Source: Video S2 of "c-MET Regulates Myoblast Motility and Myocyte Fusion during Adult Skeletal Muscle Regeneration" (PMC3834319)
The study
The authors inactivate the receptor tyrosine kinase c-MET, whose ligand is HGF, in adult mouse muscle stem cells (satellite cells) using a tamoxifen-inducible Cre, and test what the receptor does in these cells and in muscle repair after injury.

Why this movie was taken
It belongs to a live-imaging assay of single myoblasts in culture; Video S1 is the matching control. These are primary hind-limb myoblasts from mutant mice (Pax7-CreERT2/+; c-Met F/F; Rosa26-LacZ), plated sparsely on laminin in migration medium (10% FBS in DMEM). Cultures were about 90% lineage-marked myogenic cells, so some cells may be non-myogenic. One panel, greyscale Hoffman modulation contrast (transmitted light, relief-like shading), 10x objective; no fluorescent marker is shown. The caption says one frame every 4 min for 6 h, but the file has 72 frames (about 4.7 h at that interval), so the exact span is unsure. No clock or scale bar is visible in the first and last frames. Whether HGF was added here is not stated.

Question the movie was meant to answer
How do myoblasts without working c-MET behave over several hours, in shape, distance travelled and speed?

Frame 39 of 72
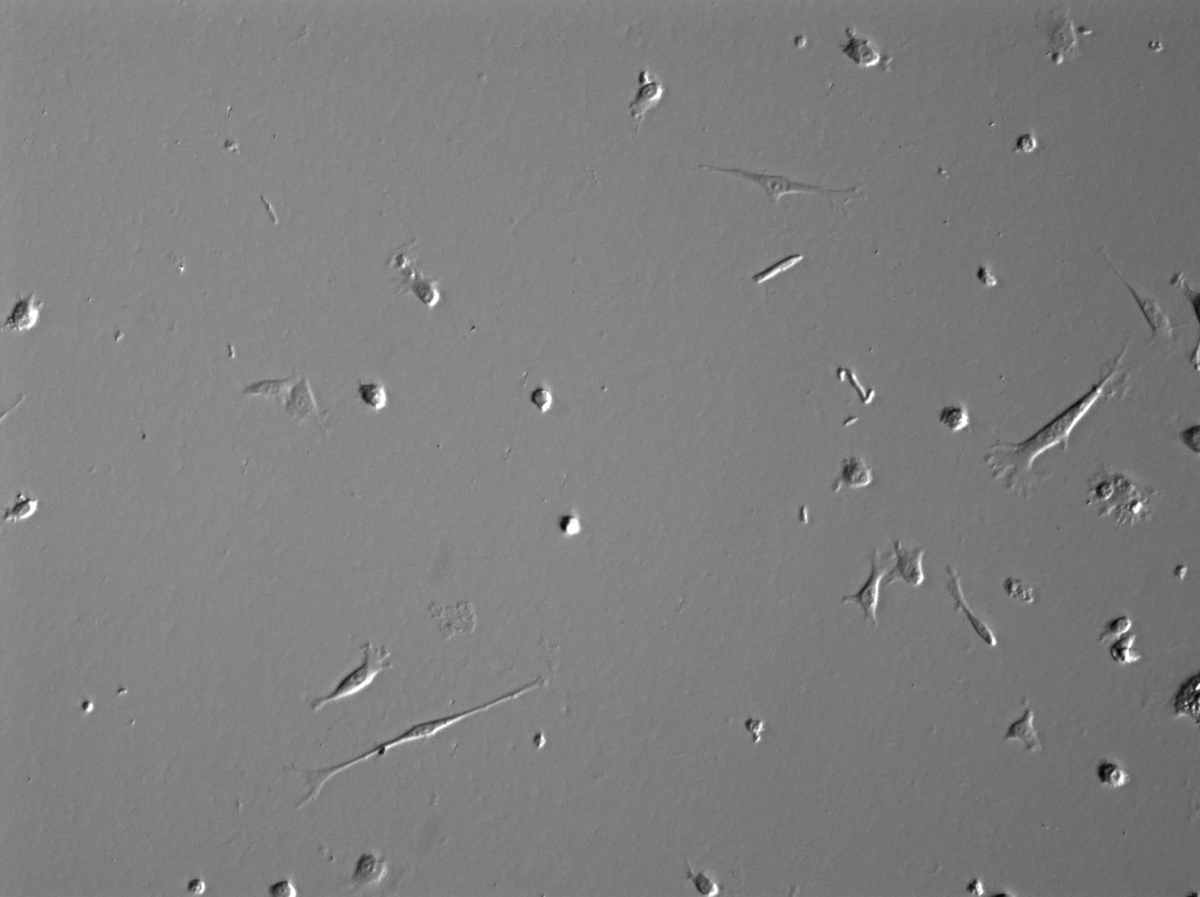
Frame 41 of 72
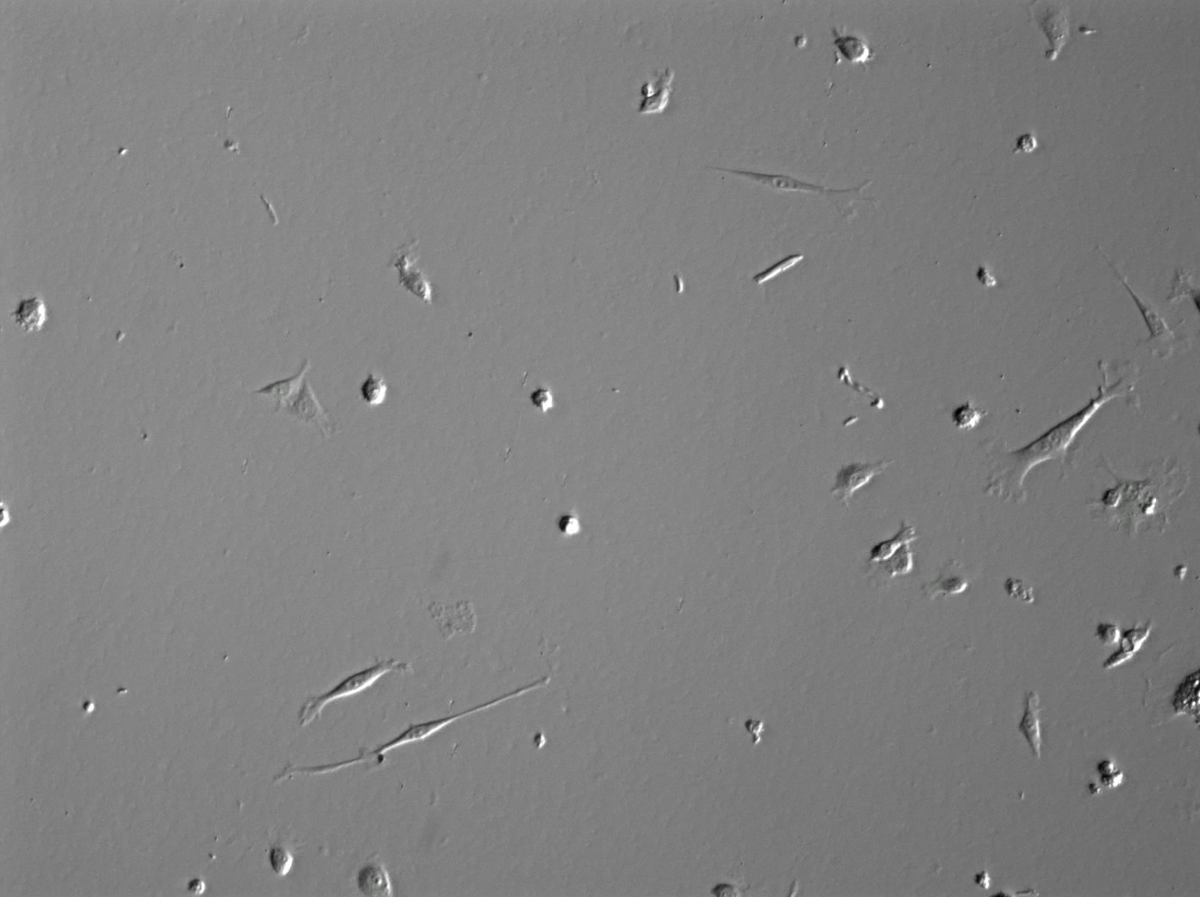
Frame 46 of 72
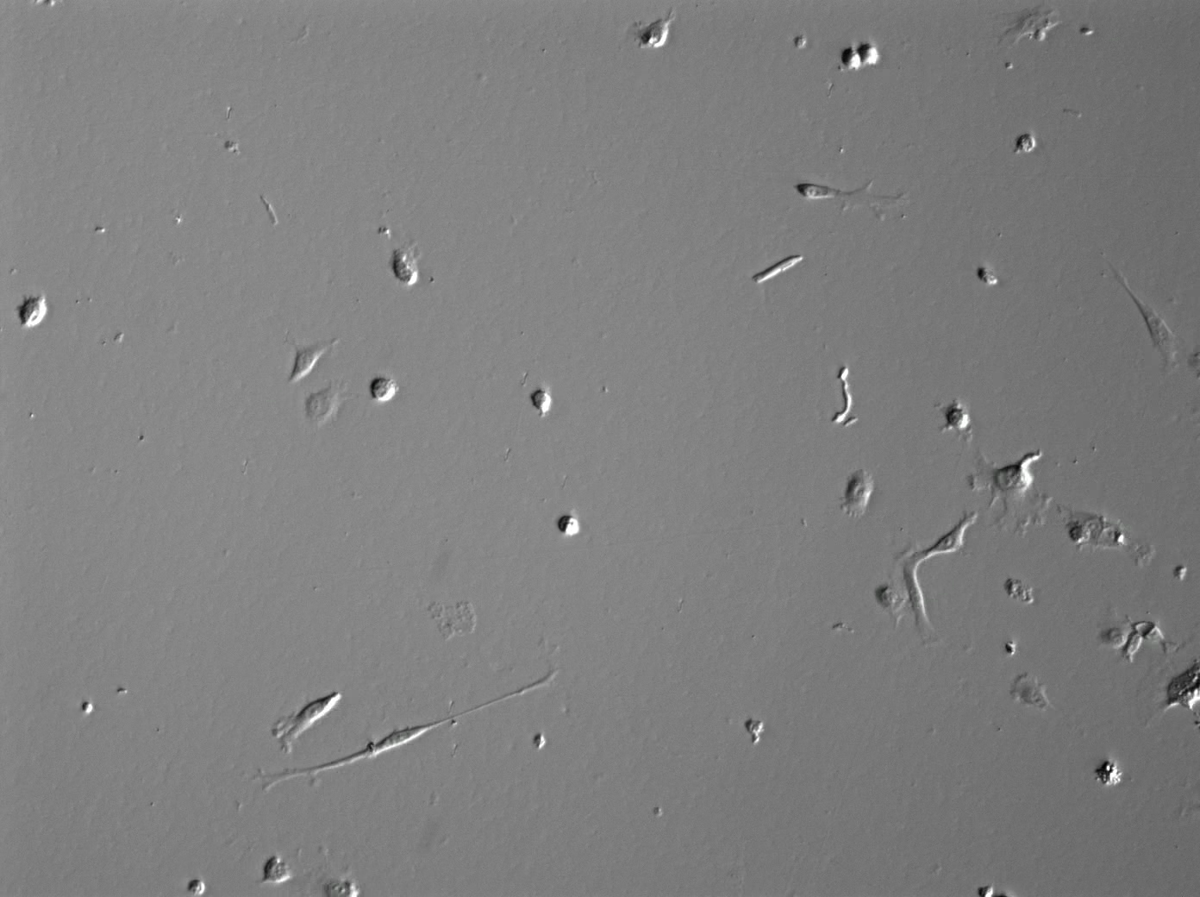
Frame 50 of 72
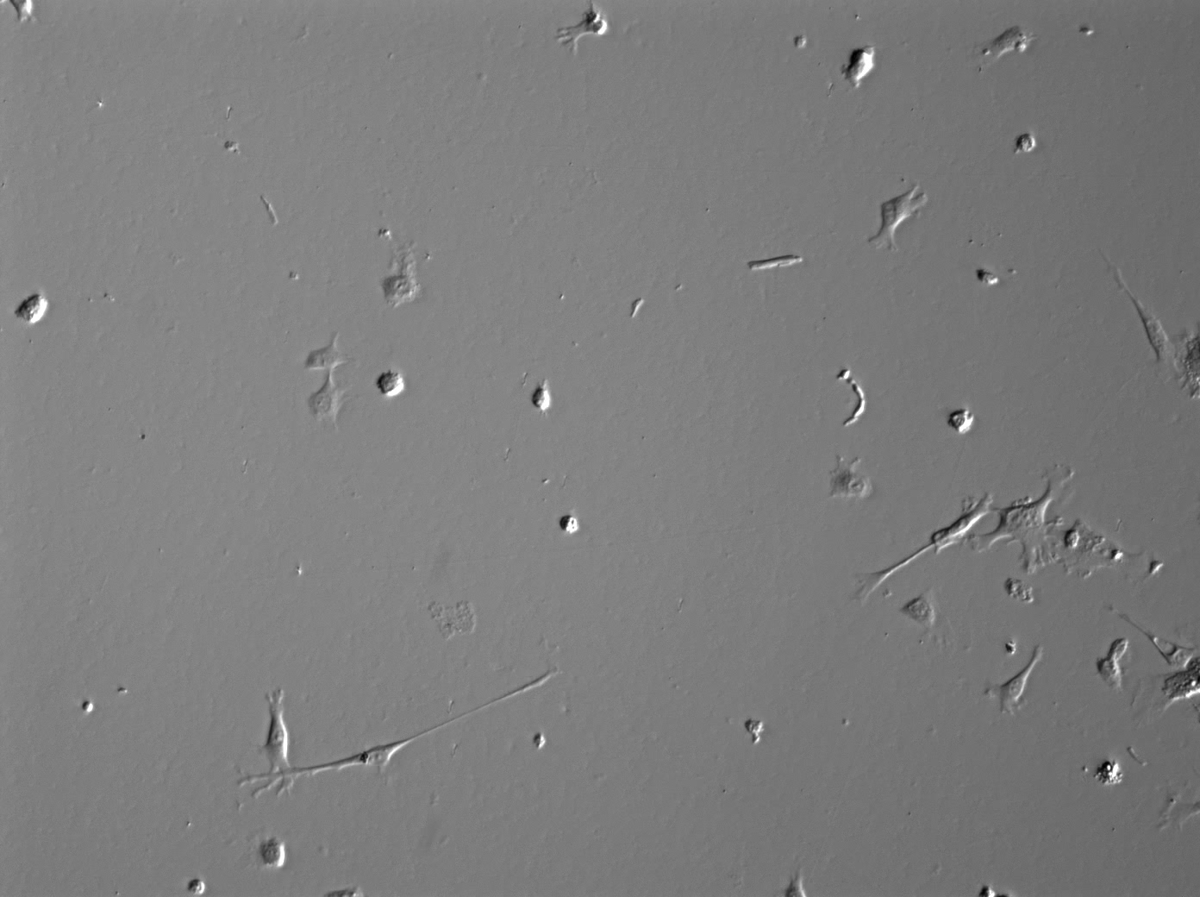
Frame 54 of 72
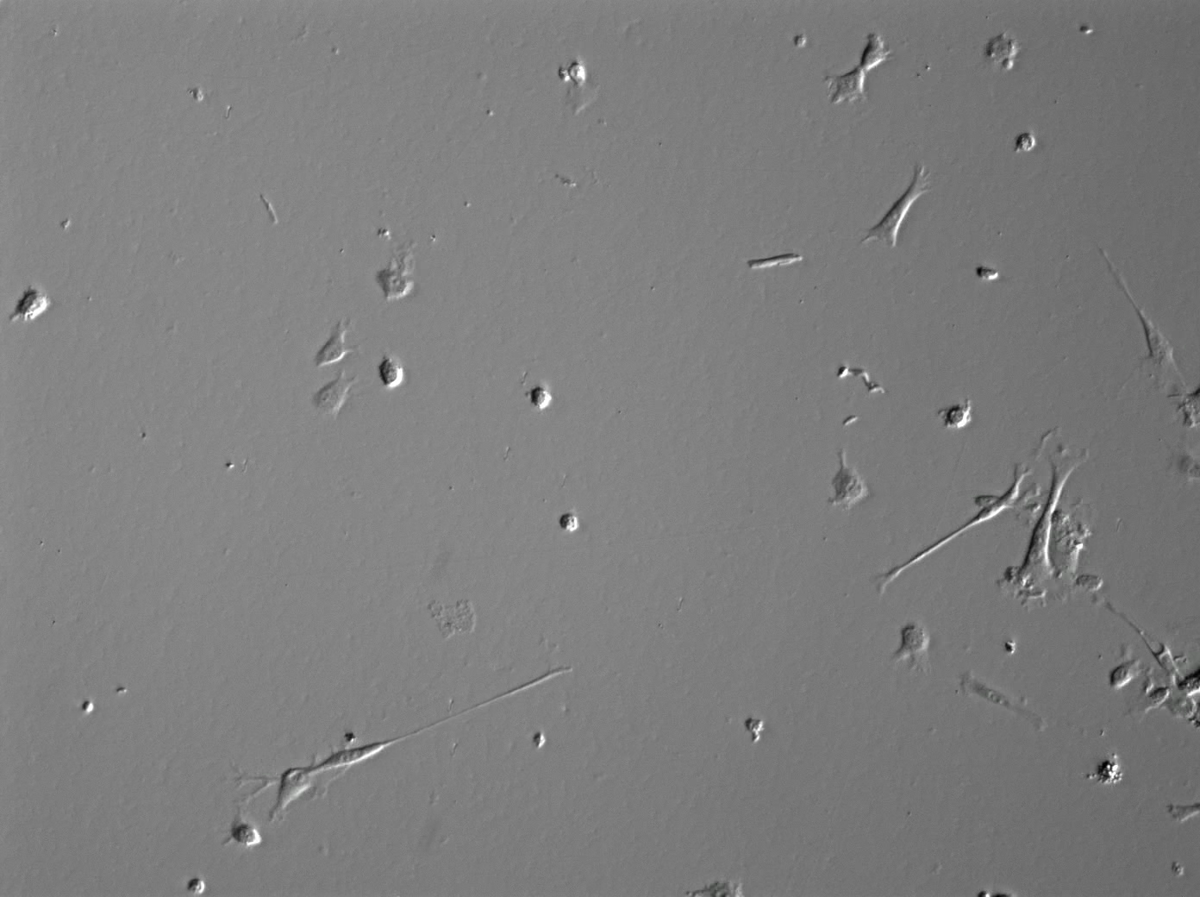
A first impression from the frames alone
A living compact cell turns into a blebbed, raspberry-like body: a probable death event not in the notes. This cell keeps a compact, fringed, changing outline through about frame 39, looks lobed at 41, and by frames 43 to 46 is a cluster of refractile beads. It never re-spreads. That sequence and its irreversibility resemble apoptotic blebbing and fragmentation, an established morphology. It differs from the smooth mitotic spheres and from the reversible rounding seen elsewhere. c-MET is a known survival receptor in other settings, so loss of survival signalling is one possible cause; ordinary culture death or phototoxicity is another. If deaths differ between genotypes, motility counts that include dying compact cells would be biased.

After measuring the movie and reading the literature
One mutant muscle cell dies on camera
One muscle precursor cell in the c-MET-mutant movie abruptly shrinks, breaks into beads within about 20 minutes and never recovers, which looks like ordinary cell death; two cells in the control movie also appear to die, so nothing ties it to the missing receptor.

Nothing here tests why the cell died. There is no death marker, no c-MET stain of this cell and only one field per genotype, and the one comparison available went against a mutant-specific reading: the control field has two death-like events.

What is seen is clear for one cell. A compact, fringed cell in the lower right of the mutant movie extends and withdraws short processes for over half the film. At frame 40 its surface roughens, at 41 it is lobed, at 42-43 it is compact, and by 44-46 it is a heap of refractile beads. Area falls from 1244 to 1041 px between frames 39 and 42, texture rises, and similarity to the previous frame drops to 0.56-0.68 before settling at 0.93 or above. It stays still until another cell touches it near frame 63, and never re-spreads.

The measurements are not all one-sided. Bead counts overlap earlier values until about frame 50, area partly rebounds as beads spread, the living cell had earlier similarity dips to 0.74, and some pixels saturate. The case rests on the images together with lasting stillness. Debris passes close at frames 40-41, but the cell has already roughened and ends smaller, so landing debris is unlikely.

Figure S2 shows the same field with a lineage label, and a dim signal lies where this cell is: it was probably myogenic. Whether its c-Met was deleted is inferred from genotype.

In the control, a round cell at frames 8-9 and a spindle at 12-14 suddenly lose contrast and stay in place. Their form is lytic rather than beaded, and death is inferred for them too. The mutant has this one clear event and one doubtful, slow shrinkage. These counts give no genotype difference in either direction.

The paper does not mention death in the migration assay in any passage found, and Figure 5 plots only shape, paths and speed. Figure S3 reports slightly more caspase-3-positive mutant cells in differentiating cultures, and HGF/MET protects muscle stem cells elsewhere, so a survival role remains plausible. Myoblast death by condensation and blebbing has been filmed before. The suggested bias in motility counts is untested: whether this cell was tracked is unknown. The event is real and ordinary; caspase-reporter imaging of many fields, scored blind, would settle the rate.

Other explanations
1) Floating debris landed on the cell (about 3%). For: a beaded fragment passes at frames 40 and 41, is gone at 42, and lobed debris settles elsewhere by frame 6; the sphere at frame 41 could be a visitor. Against: roughening starts while the fragment is separate, the body ends smaller, the ring-like structure persists to 42. 2) Reversible rounding or live blebbing (about 2%). For: control cells near (725,110) and (210,580) look bead-edged. Against: those go on remodelling; this body is still for about 20 frames. 3) Mitosis (under 1%): no two smooth halves, no daughters; control division for comparison in a check. 4) Necrosis or lysis as the type (about 20%): control ghosts lose contrast and keep outline; this body condenses and gains texture; beads alone do not prove apoptosis. 5) Focus or display artefact (under 1%): neighbours unchanged, though some pixels saturate. 6) Lost c-MET survival signalling: plausible from checks but not supported by 1 mutant event against 2 control events.

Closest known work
Nearest: PMC3712004 (opened): live imaging of C2 myoblasts, death shown by condensation, blebbing and lysis. Same kind of event; differs in cell line, differentiation medium, no c-MET mutation. Left as new: only that one primary c-Met-mutant-culture cell does this in migration medium, which is not a new phenomenon. PMC8370772 (opened): Met-mutant muscle stem cells show modestly more TUNEL in injured muscle, more with Cxcr4 loss; cultures treated with TNF-alpha are protected by HGF. Same receptor; fixed tissue or TNF-treated culture. PMC2528937 (opened): the partial Met agonist Magic-F1 protects myogenic precursors from apoptosis; gain of function. PMC3834319 (source, opened). PMC12897927 (abstract only): phagocytic myoblasts; relevant only to the late contact.

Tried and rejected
Wrong coordinates in checks, repeated in 8 and 10. A bead-density detector flagged the target, persistently from frame 20, well before death, and also fired on living textured cells, so it failed as a death counter; its control listing was cut short. Deaths were then sought by eye at sampled frames in most of both fields; short-lived events and cells leaving the frame can be missed. Control cells at (725,110) and (210,580) rejected as deaths because they remodel. Mutant body B at (570,524), at the place of a bright spot in Figure S2, blebs at frames 16-20, then becomes smooth, shrinks (1239 to about 740-815 px) and is nearly still from about frame 54: a doubtful second mutant death, with no clear moment. Body A at (541,388) uncounted. Crowded mutant cells near the right edge keep moving; none gave a second clear beaded death, but overlap and edge loss limit this.

